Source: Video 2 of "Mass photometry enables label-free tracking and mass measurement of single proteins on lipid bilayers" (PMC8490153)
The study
The authors adapt mass photometry, a label-free light-scattering method that estimates the mass of single molecules from their image contrast, to proteins on supported lipid bilayers. Their test protein is purified wild-type dynamin-1, a 100 kDa membrane-remodelling GTPase, on a DOPC-DOPS (60-40) bilayer on glass. No cells are present.

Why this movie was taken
To follow a single protein particle on the bilayer. There is no fluorescent label. Each frame is divided by the median of the surrounding frames (201-frame window) to remove the static glass background. The grey bar gives contrast, from 0.010 (white) to -0.020 (black). A red circle marks the particle of interest and is drawn only when the software detected it. 6 µl of 1 µM dynamin was added to 60 µl buffer with minimal mixing; no GTP is mentioned. Single panel, field about 9.4 x 6.2 µm, acquired at 331 Hz, displayed at 25 frames per second; the printed clock runs from 0 to about 18.6 s. Scale bar 1 µm.

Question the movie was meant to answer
How does the circled particle behave over time, in position and contrast, and what do the other particles in the field do?

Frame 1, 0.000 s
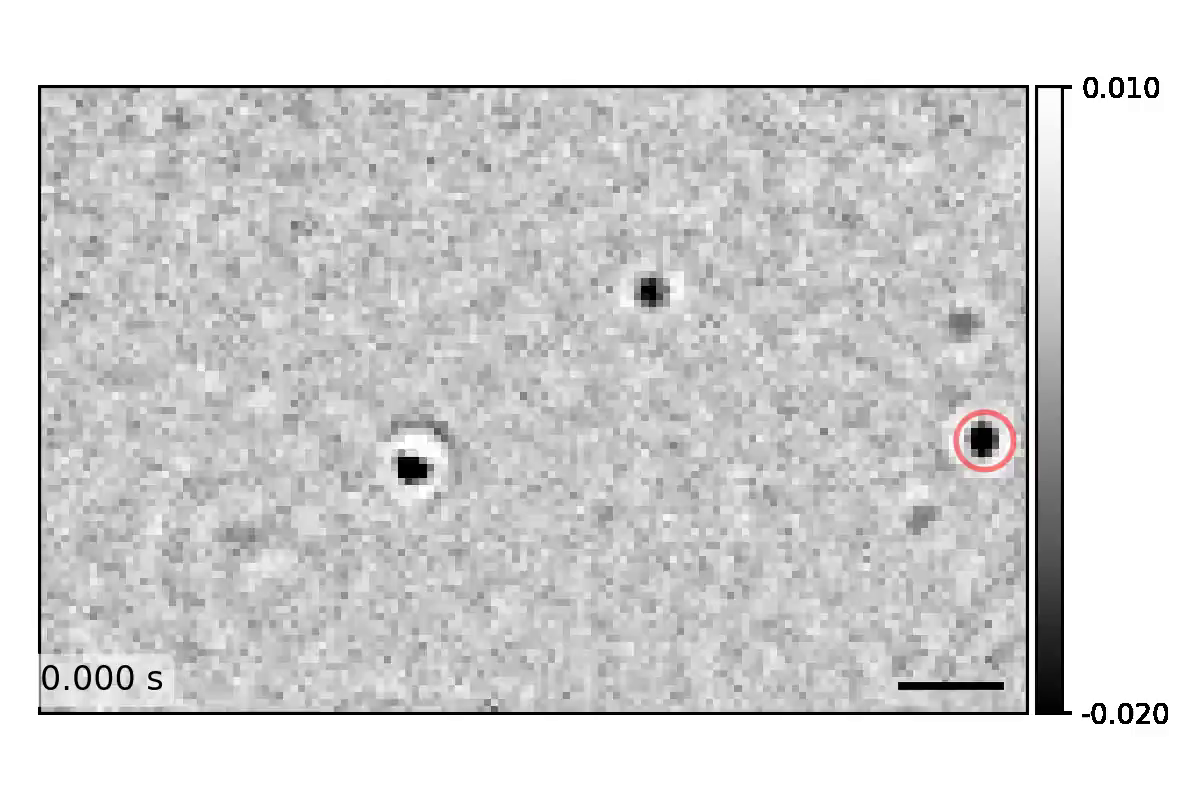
Dynamin-1 is being watched as it meets a flat, fluid bilayer containing the acidic lipid DOPS. From other work, dynamin's PH domain binds anionic lipids, and its stalks join into dimers, tetramers and larger assemblies. In neurons these form helices around the necks of budding vesicles, and GTP hydrolysis drives fission. Here there is no neck and no mentioned GTP, so the experiment probes binding, diffusion and assembly. Each protein complex scatters light roughly in proportion to its mass, so a darker spot means a heavier complex, and a sudden contrast change could report gain or loss of subunits.

At the start, the membrane is sparsely occupied by complexes of clearly different sizes. The circled one is near the dark limit of the scale, so it is probably a sizeable oligomer, while two much fainter neighbours are probably smaller ones. A particle near mid-field is also dark. The heaviest-looking, left of centre, has an uneven bright surround, which may mean that it moves slowly or is confined, so that the median background includes part of its own signal. Anything immobile throughout the roughly 0.6 s window would be erased, so these visible complexes are probably mobile or recently arrived. One frame cannot yet show their motion.

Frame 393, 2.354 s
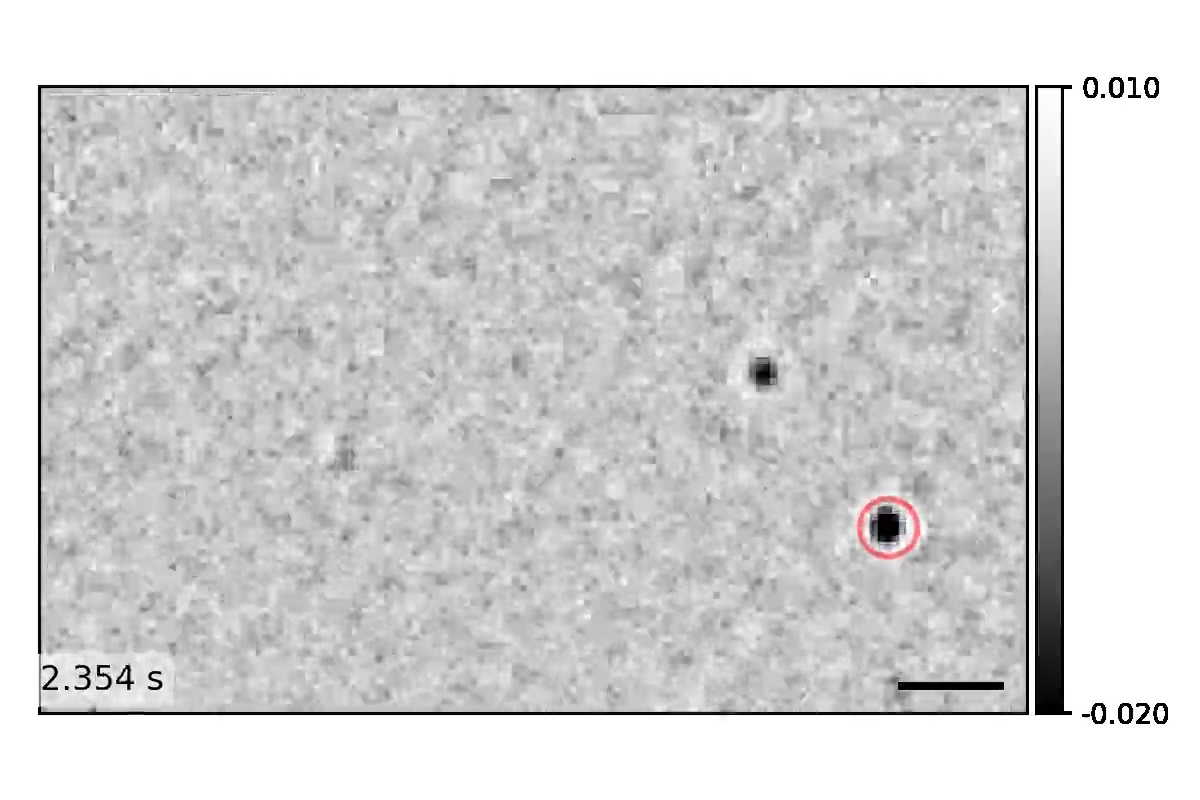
The circled dynamin complex moves laterally while staying bound, as expected if its PH domains hold it to fluid lipids. Its path is irregular and doubles back, in steps of up to about 0.7 µm per 36 ms, to end only about 1.2 µm from its start. Its diffusion coefficient is about 0.7–0.8 µm²/s, slower than typically reported for free lipids.

A lighter complex reaches it at 1.09 s and stays within about 1.1 µm for 0.9 s. The two overlap at 1.195 and 1.376 s and part each time, so repeated contact brings no lasting assembly. The circled spot's dark core is no larger afterwards; halving or doubling of mass would have shown, though smaller changes could hide at the scale limit.

A second heavy complex replaces a faint spot at 1.12 s, about 1 µm inside the field, diffuses at about 0.4 µm²/s until 1.92 s and is gone by 2.1 s. Because it kept moving, landing and release are likelier than erasure. The slow left-hand complex vanishes by 1.2 s, leaving a faint ring, and a similar one reappears nearby at 1.6 s. It probably paused and was absorbed into the median background, so its absence need not mean detachment.

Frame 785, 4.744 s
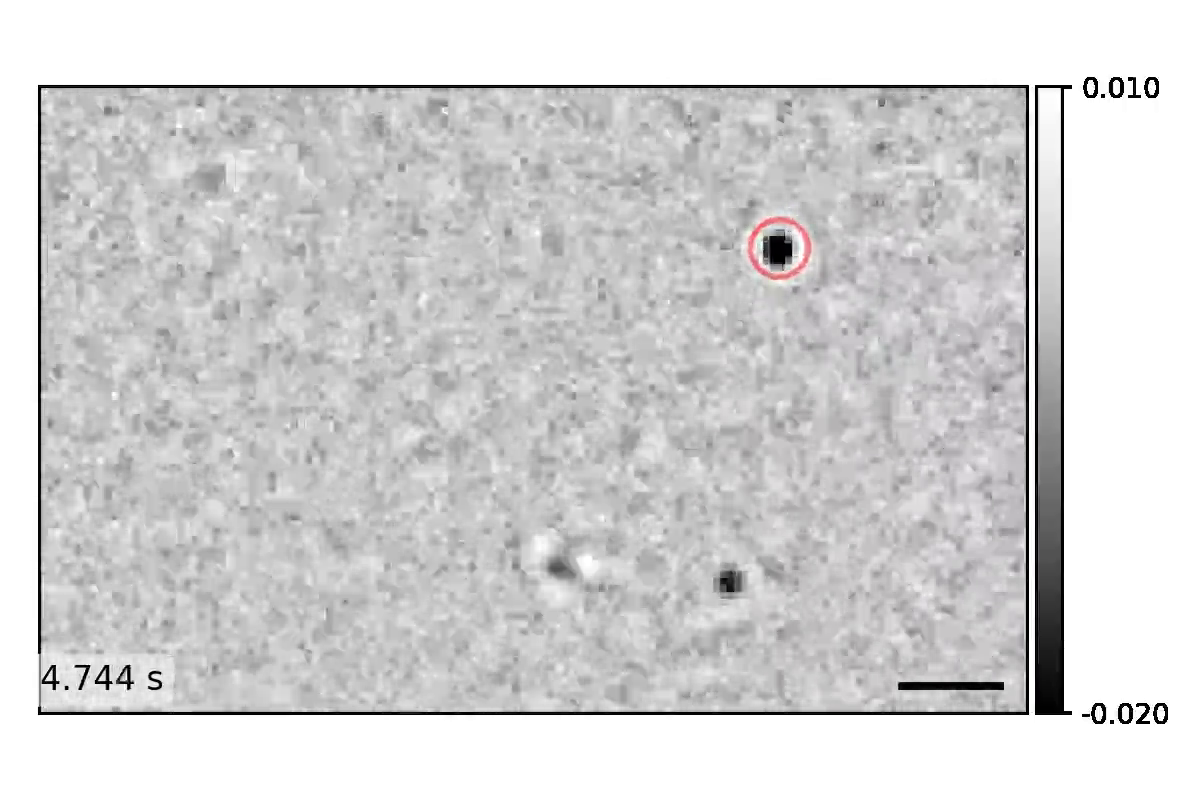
The circled dynamin complex continues its wandering, membrane-bound diffusion, first past the lighter complex and later away from it, ending about 2.8 µm from its position at 2.354 s. Its steps give about 0.5 µm²/s, somewhat below the first interval. It stays dark and compact with a dark core of constant size, so it neither halves nor doubles, though smaller changes could be hidden by the saturated scale.

The lighter complex, if it is the same one throughout, moves at a similar rate. Mass alone therefore does not seem to set mobility here; drag may depend more on how many lipids each complex holds. Another light complex comes within about 1 µm of the circled one near 3.5 s, without visible joining.

The heavy left-hand complex is back by about 2.6 s and drifts by tenths of a micrometre at only about 0.1 µm²/s. It then fades at its site after 3.73 s, leaving a faint trace, with no new complex beside it. This supports pausing over detachment, though its later absence is ambiguous. Lower in the field, distorted bright-and-dark spots show at different places at 4.67 and 4.74 s but not between, so they are probably particles passing in solution rather than slow bound complexes.

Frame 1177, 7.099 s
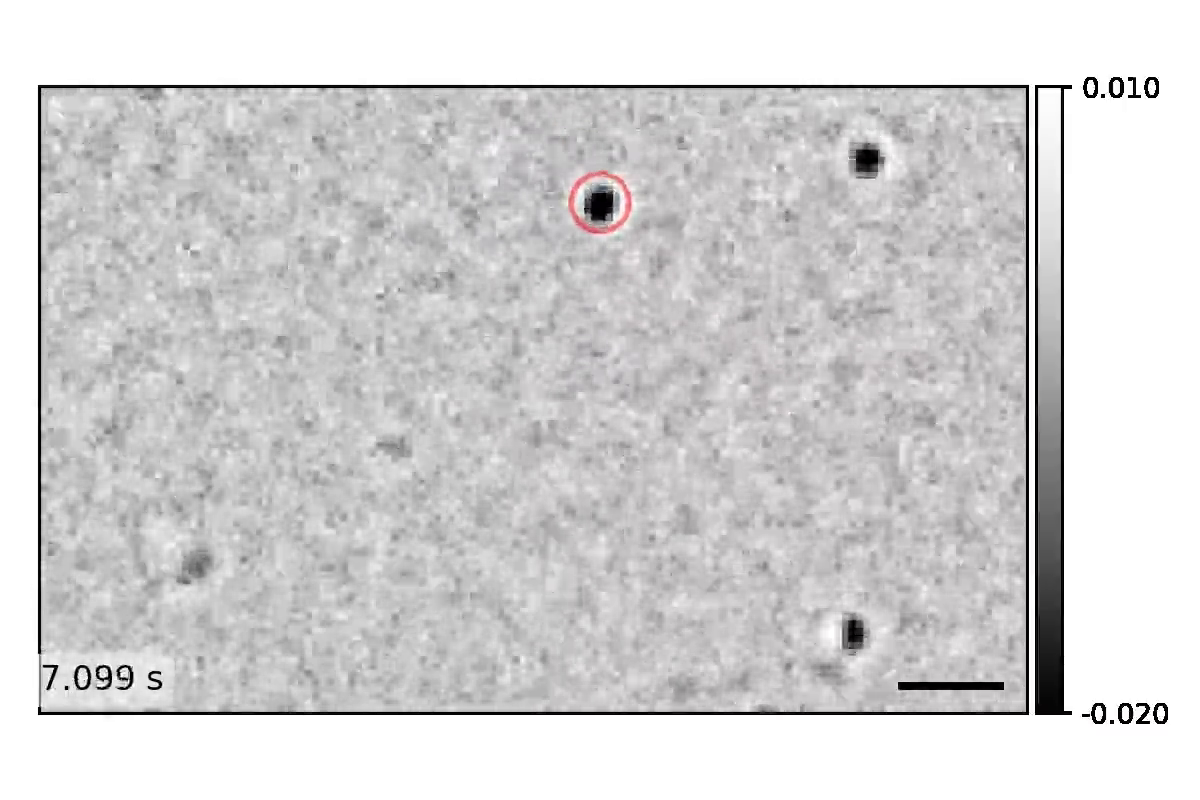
The circled dynamin complex remains membrane-bound and keeps diffusing, ending about 1.7 µm from its position at 4.744 s. Between 5.143 and 5.505 s it ends almost where it began, yet it takes steps of 0.1–0.5 µm throughout, so this was a chance return, not a pause. The interval gives about 0.5 µm²/s again, so mobility has not changed. Its dark core keeps its size, so no stepwise halving or doubling occurs; smaller changes stay hidden by saturation.

Left of centre, a heavy complex dwells within about 0.3 µm of one site from about 5.4 to 6.34 s, then leaves only a faint remnant. Its darkness varies and a bright-and-dark halo sits beside it as it shifts. Local pinning or slow motion probably lets its own signal enter the median background, so this is not evidence of assembly or loss. A lighter complex shows about 1 µm from the circled one only at 6.338 s, possibly a brief touch on the bilayer. More complexes appear near the edges, probably by lateral diffusion, though binding from solution remains possible.

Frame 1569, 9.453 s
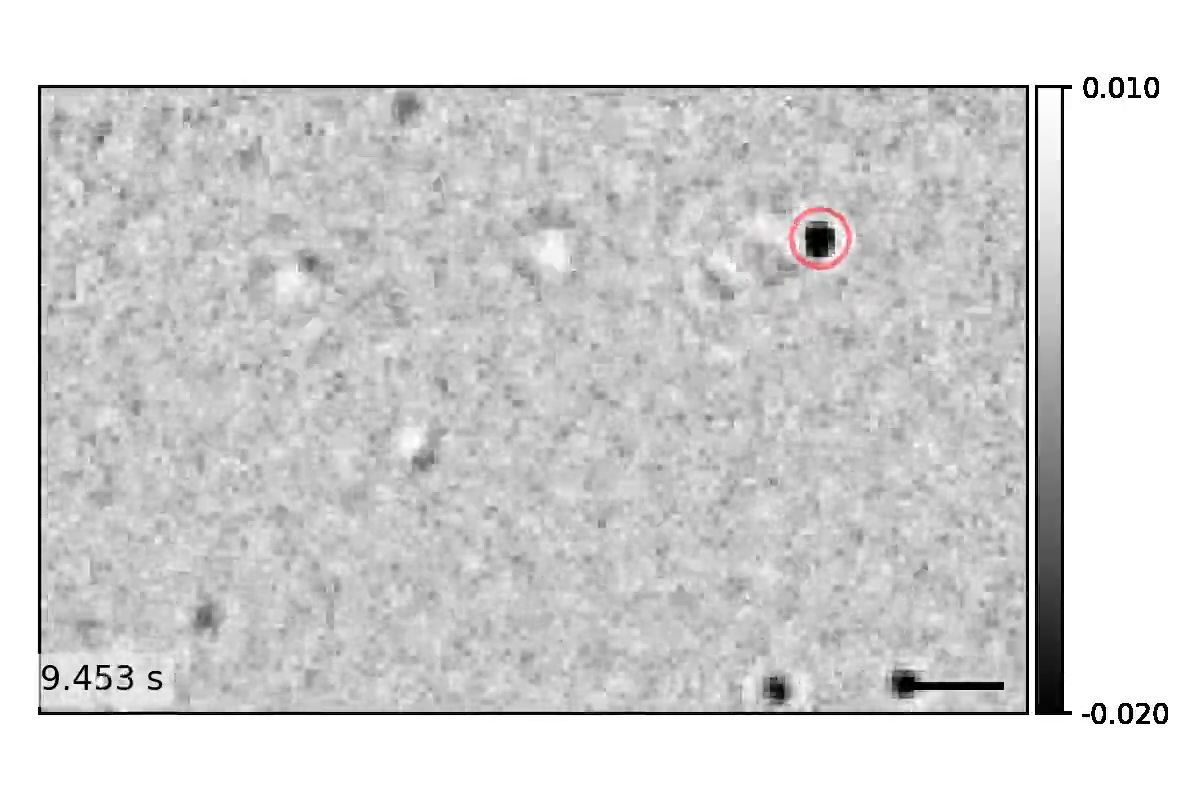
Dynamin complexes keep meeting on the bilayer, with no visible lasting assembly. The circled complex returns to within 0.05 µm of its 7.099 s position at 7.497 s, but through steps of 0.05–0.4 µm, so it was never held still. It ends roughly 2.1 µm from its start, at about 0.4 µm²/s. A lighter complex about 0.5 µm away at 7.497 s is gone 36 ms later; the circled spot's dark core does not grow, so diffusion away or brief touch is simpler than capture.

Two dark complexes near the lower edge overlap at 7.46–7.50 s, resolve by 7.533 s, overlap again near 7.97 s, and end about 1.2 µm apart. Repeated parting points to passing encounters, not one assembly splitting once.

The heavy left-hand complex moves at about 0.14 µm²/s until 8.66 s, roughly threefold slower than the circled one, perhaps from more lipid contacts or transient pinning. A small bright-and-dark mark later flickers at its site, probably its background.

From 9.344 s a bright-and-dark object jumps about 1 µm per 36 ms and lies, dark and haloed, 0.6 µm from the circled complex at 9.416 s. It is gone by 9.453 s and is probably a vesicle or aggregate in solution, not a bound complex.

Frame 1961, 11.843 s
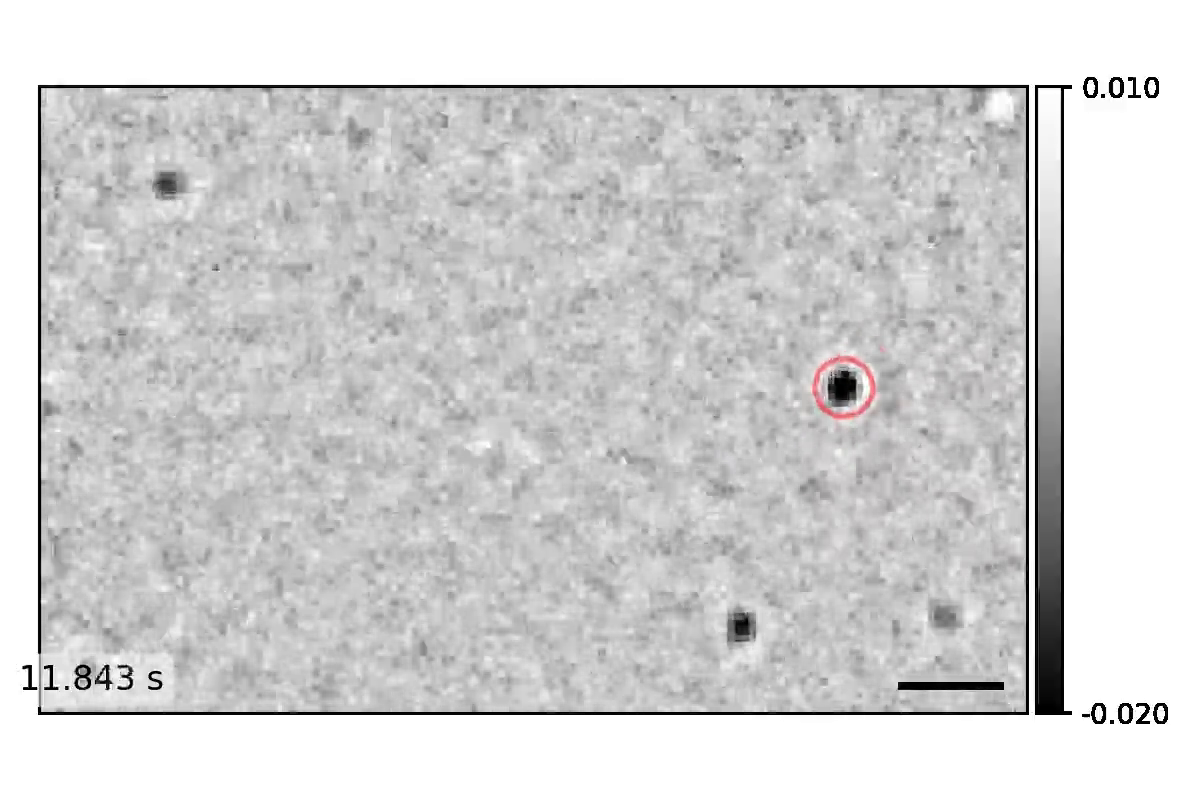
The circled dynamin complex stays bound to the bilayer and keeps diffusing at about 0.5 µm²/s, and it meets partners without lasting assembly. A lighter complex lies about 1 µm away at 9.634 s. Another appears about 0.5 µm from it at 10.068 s, almost touching, and is gone by 10.141 s. The circled spot's dark core is no larger afterwards, so lasting capture of a sizeable partner is unlikely; the visitor probably bound only briefly or moved off. Its path drifts in one general direction for about a second before turning back, which free diffusion can produce.

From about 9.9 to 10.25 s, objects whose contrast flips between bright and dark cross the left half of the field by about 1 µm between frames, so they are probably vesicles or aggregates in solution.

Left of centre, a paired dark and bright signal returns to one site, but only intermittently: at 11.046 and 11.445 s, and not in the frames just around them. A complex is probably pinned there, or a contaminant wobbles in place.

Near the lower edge, one of two complexes is cut by the edge at 11.046 s, absent by 11.08 s, and two are seen again at 11.30 s. Exit and return explain this better than joining.

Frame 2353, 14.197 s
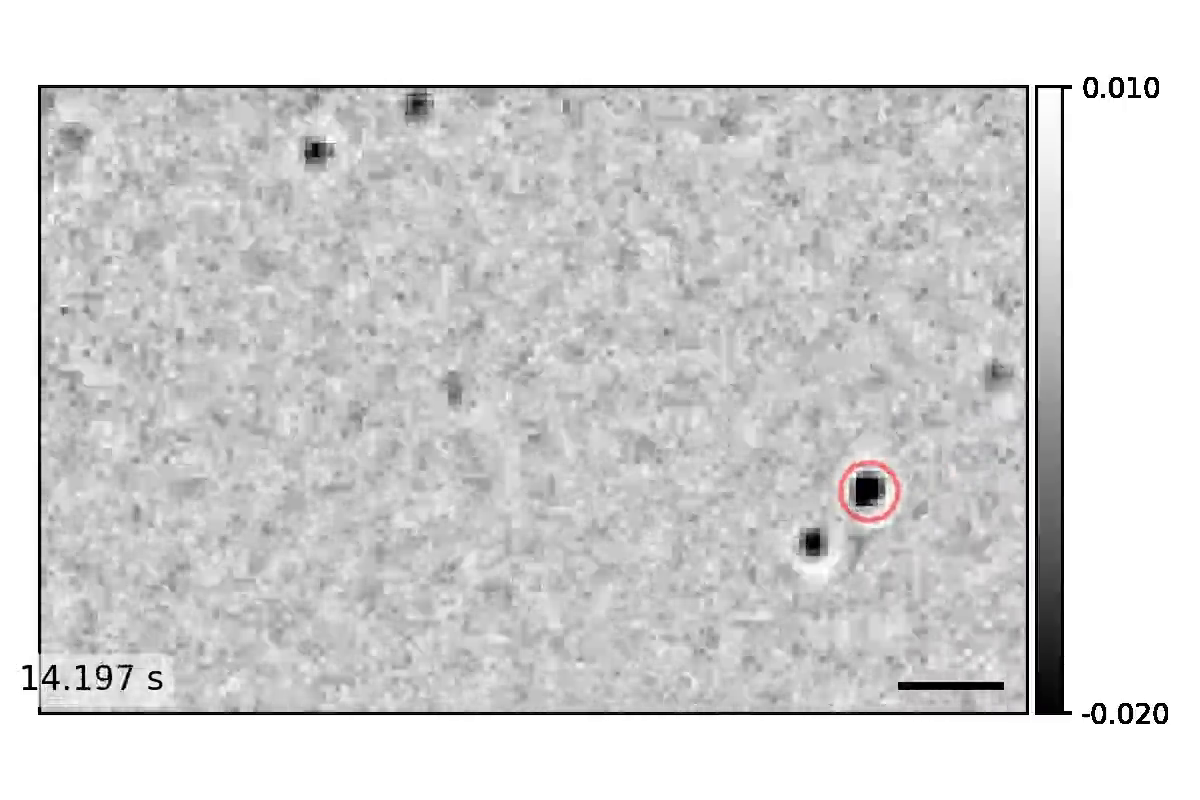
The circled dynamin complex stays bound and wanders on at about 0.5 µm²/s, passing several lighter complexes without visible lasting joining. One is about 1 µm away at 12.39 s, one lies about 0.5 µm away on its edge side by 12.785 s, and a third comes within about 0.6 µm at 14.12–14.20 s. The circled spot keeps its dark core, with no sign of lasting doubling or halving.

Near the lower edge, two complexes close in at 12.50 s, merge into one elongated spot at 12.604 s, and are two again by 12.712 s. Both then remain separate for about a second, so this was an encounter within optical resolution, not lasting assembly.

One lighter complex, if the same from 13.002 s, shifts only 0.2–0.5 µm per 0.4 s. Its spot pales near 13.73–13.84 s and darkens again, probably because slow motion let the median background absorb part of it, not because subunits left and returned.

A much heavier complex appears left of centre at 12.82 s, moves at about 0.2 µm²/s, and vanishes by 13.73 s; a similar spot flashes near there only at 14.089 s. Pinning with background absorption is likely, though release and a new arrival remain possible.

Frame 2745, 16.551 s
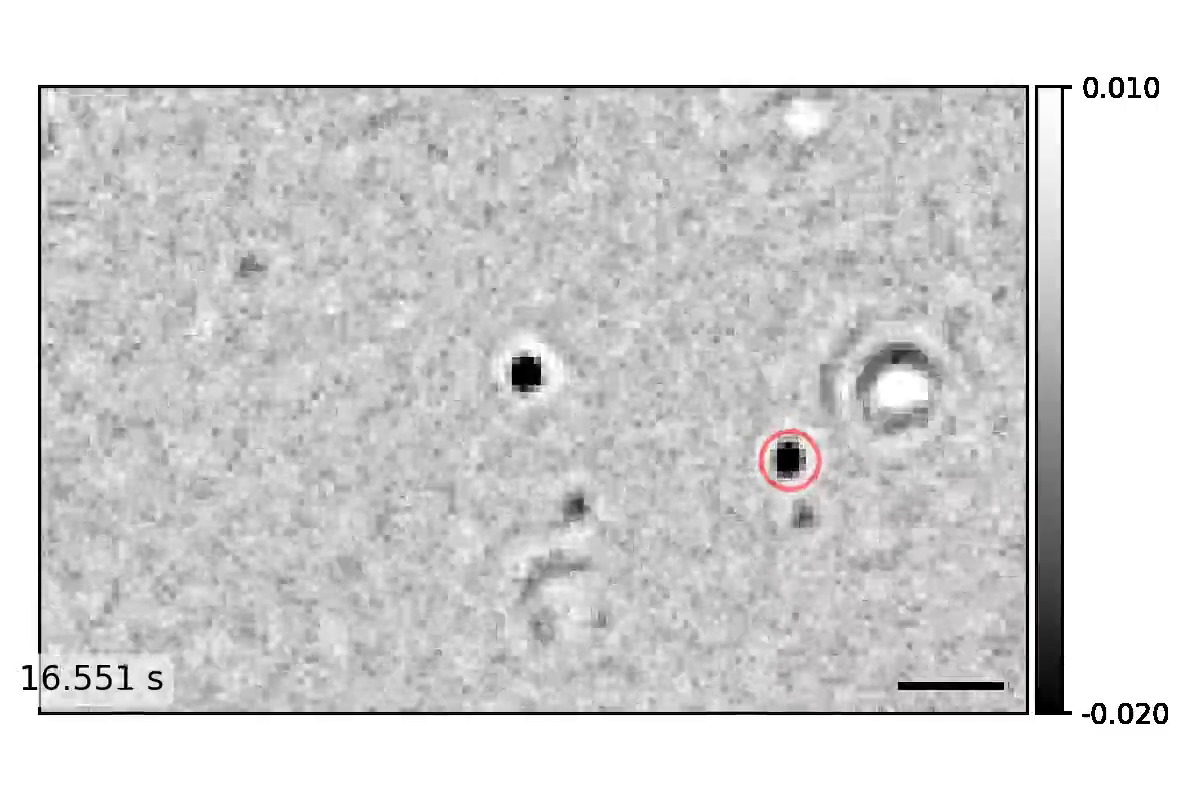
The circled dynamin complex keeps diffusing while bound, and close contact still yields no visible lasting assembly. The lighter complex moves in to about 0.3 µm at 14.41–14.52 s, where their spots touch, then parts by 14.56 s and lingers within about 1 µm until 14.81 s. The circled spot's dark core is unchanged afterwards, so it gained little or no lasting mass. It diffuses at about 0.5 µm²/s.

A much fainter complex then stays 0.4–0.7 µm from it at 15.79–16.12 s, and one is beside it again at 16.33–16.59 s, while the circled complex travels more than 1 µm. Repeated chance passing by small complexes could explain this, but brief co-diffusion through a weak contact is possible; between these stays the neighbour is farther off or unseen.

A heavy complex dwells left of centre at 14.31–14.92 s, at under 0.1 µm²/s, and pales before vanishing. Another sits near the same place from about 16.3 s, which suggests a repeatedly occupied pinning site, though identity is unproven.

Ringed objects flip between dark and bright and jump between frames, near the lower left at 14.74–14.96 s and about 1 µm from the circled complex at 16.44–16.55 s. They are probably vesicles or aggregates passing above the bilayer, because interference contrast can change sign with height.

